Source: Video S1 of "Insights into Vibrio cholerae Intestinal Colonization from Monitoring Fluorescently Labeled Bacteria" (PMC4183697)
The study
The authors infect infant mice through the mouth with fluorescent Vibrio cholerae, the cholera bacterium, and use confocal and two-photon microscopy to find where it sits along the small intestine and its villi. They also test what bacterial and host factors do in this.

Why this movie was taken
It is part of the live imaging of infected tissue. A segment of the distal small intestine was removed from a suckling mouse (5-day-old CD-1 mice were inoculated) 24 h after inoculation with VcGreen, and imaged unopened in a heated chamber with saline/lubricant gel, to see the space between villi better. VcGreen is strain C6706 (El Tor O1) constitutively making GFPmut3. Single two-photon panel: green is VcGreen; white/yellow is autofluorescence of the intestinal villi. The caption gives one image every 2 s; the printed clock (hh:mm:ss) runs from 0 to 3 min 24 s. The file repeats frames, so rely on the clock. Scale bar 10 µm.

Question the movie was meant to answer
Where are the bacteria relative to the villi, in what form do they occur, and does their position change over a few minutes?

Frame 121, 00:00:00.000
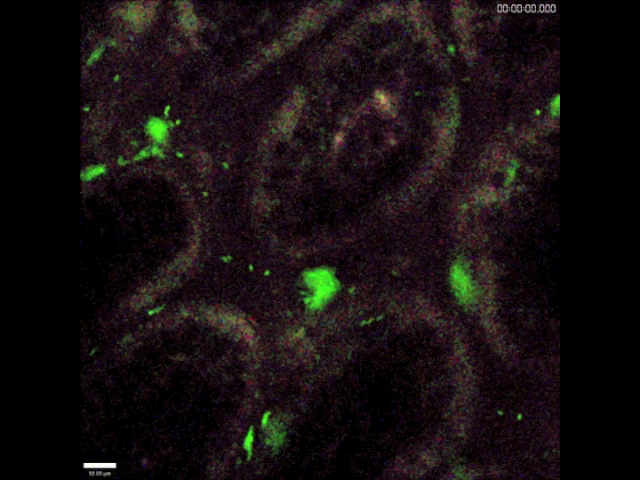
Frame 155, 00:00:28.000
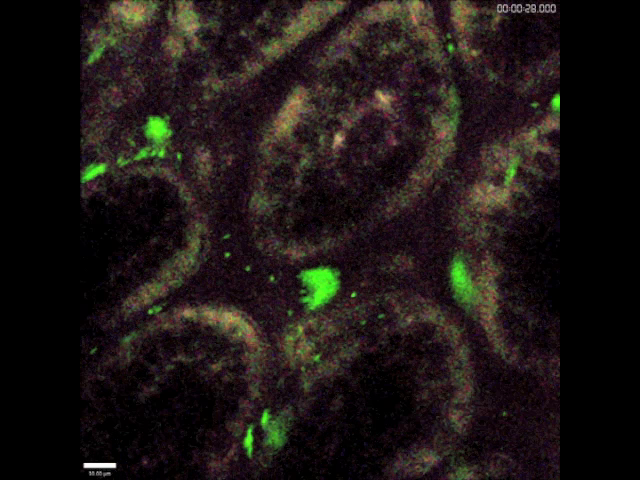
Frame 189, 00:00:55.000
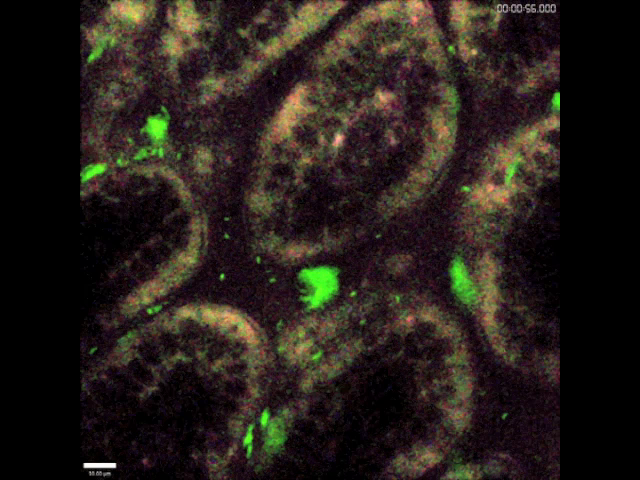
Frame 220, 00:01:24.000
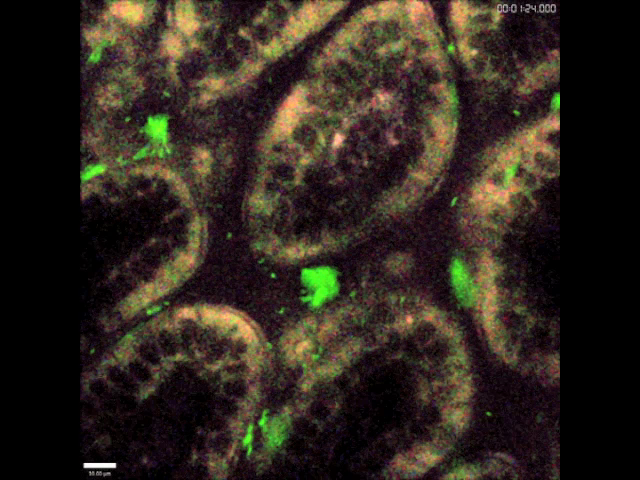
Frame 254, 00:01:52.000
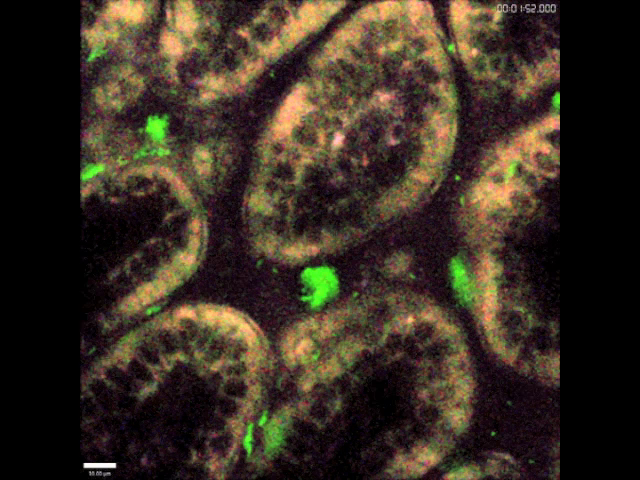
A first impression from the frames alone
Epithelial autofluorescence climbs steadily and unmasks cell-by-cell structure while lumen and villus cores stay dark. The enterocytes go from a faint band to a bright layer with dark round compartments in rows. The lumen and deep villus cores change far less, so a simple gain change fits poorly. The rise occurs in every villus and continues to the end. NAD(P)H build-up as the excised gut loses oxygen, or laser-induced photoproducts, would both do this; a focus change may contribute. It matters because the bacterial behaviour is read in tissue that is changing metabolically or being damaged. The dark compartments need not all be nuclei: suckling-age ileal enterocytes are known to carry large supranuclear lysosomal vacuoles, so some could be vacuoles.

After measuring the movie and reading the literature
Gut lining brightens steadily while being laser-scanned
In one movie of excised infant-mouse gut, the natural glow of the lining rises about fourfold on the display in all nine villus regions measured, probably because the imaging laser makes fluorescent products in the tissue, though no unscanned tissue was filmed to prove it.

The cause of this brightening cannot be proved from the files: there is no unscanned neighbour and no laser power series. The brightening itself is real. In 9 of 9 villus regions the epithelium rises 3.7- to 4.8-fold on the display, almost in step with time. A gain change does not explain it: a patch of lumen and a patch of epithelium that begin alike end at 25 and 90. Three of four bacterial aggregates gain under 20% in green, two of them partly saturated; the fourth, against tissue, gains 63%.

Two parts of the first description fail. Villus cores do not stay dark: 12 of 12 core boxes rise 2.8- to 7-fold, against 1.2- to 2.6-fold in 5 lumen boxes. The cell pattern was there from the start: 41 of 41 dark compartments are already darker than their surroundings once early images are averaged, and relative contrast hardly changes. These compartments, a few micrometres wide and set beneath an apical band, are probably enterocyte nuclei; DAPI-stained gut in Figure S3 shows nuclei similarly placed. No nuclear dye tests this here.

The leading explanation is the laser. Repeated scanning is known to raise autofluorescence in living cells, cortex and gut sections as a mark of photodamage (PMC4208781). Here the added light has nearly the original colour, and the compartments gain less than the cytoplasm. Video S2, another explant, also brightens.

Several results speak against it or fail to help. S2 is zoomed in more, so equal power would give it about twice the dose per area, yet it brightened less; its power and depth are unknown. Tissue drifting into view in S2 gave no clear answer: the entry edge brightened less in one of two row blocks, but so did the opposite edge. Unlike the published onset after many scans, the rise here begins at once, and the compartments do rise. Constant colour also fits more of a fluorophore already present. I therefore put the laser at about 65%.

NAD(P)H from oxygen loss (12%) fits poorly with 880-950 nm excitation and a roughly tenfold net rise. Drift or swelling (10%) may contribute: six of six patches stay within 1 µm, but structural match declines and one margin seems to widen.

The source passages read do not mention the rise, and Figure 2D shows a still like the brightened tissue. What is new is only the specimen. The use is a caution: bacterial movement here was watched in tissue that was changing, perhaps because of the light.

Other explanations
1. NAD(P)H build-up from lost oxygen: about 12%. For: excised sutured gut, cytoplasmic pattern, unequal rise between the two explants would be natural. Against: excitation 880-950 nm excites NAD(P)H poorly and a roughly tenfold net rise (9 to 100) is larger than usual redox changes (both established knowledge); red and green display rise more than blue, but the filter-to-colour mapping is not stated. Lifetime, spectrum and oxygen tests cannot be run here.
2. Focus drift or swelling as main cause: about 10%; a minor share is likely. Against: in 6 of 6 patches best shift is 0-3 px (1 µm or less), and 9 of 9 regions rise alike. For: structural match falls from early (0.72-0.88) compared with mid (0.93-0.97), though early images are also noisier; one margin of the central villus seems to widen. No z-stack exists to test it. 
3. Gain, laser power or display ramp: about 6%. Against: equal-start regions diverge; rise does not scale with starting signal (r = -0.37, in pixels preselected for low end value). For: lumen also rises 1.2-2.6x. 
4. Spread of bacterial GFP or a dye: about 3%; rise is everywhere and not GFP-coloured.
Remaining 4%: unlisted causes. Dark compartments: 41 counted, 3.2-5.6 µm (10th-90th percentile), in a row basal to a bright apical band; most likely nuclei (about 80%, no nuclear dye in view, untested).

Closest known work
PMC4208781 (opened), nearest: endogenous two-photon fluorescence rises with repeated scanning and marks photodamage, in living cells, mouse cortex in vivo and cryosections including gut. Same: gradual, local to scanned tissue there, cytoplasmic; in the cell shown the nucleus does not rise. Differs: picosecond 781 nm laser, onset usually after 60-100 or more scans and sometimes spotty, dose measured; here the rise starts at once, is smooth, compartments do rise 3.7-fold, and no dose control exists. It notes that other groups blamed NADH. Left as new: only the specimen, a freshly excised, infected suckling gut. 
PMC10939229 (opened in part): microscope with inline photodamage monitoring; general support. 
PMC4270466, PMC12746077 (not opened, abstracts): lysosome-rich suckling enterocytes.

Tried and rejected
Edge-entry test in S2 as a natural unscanned control: undecided, 1 of 2 row blocks and a similar dip on the control edge. Unmixing of shot noise to recover detector colours gave negative weights. Temporal variance as a gain test is unreliable after compression. First displacement script returned nothing, rerun. Searches for this effect in intestinal explants found none.

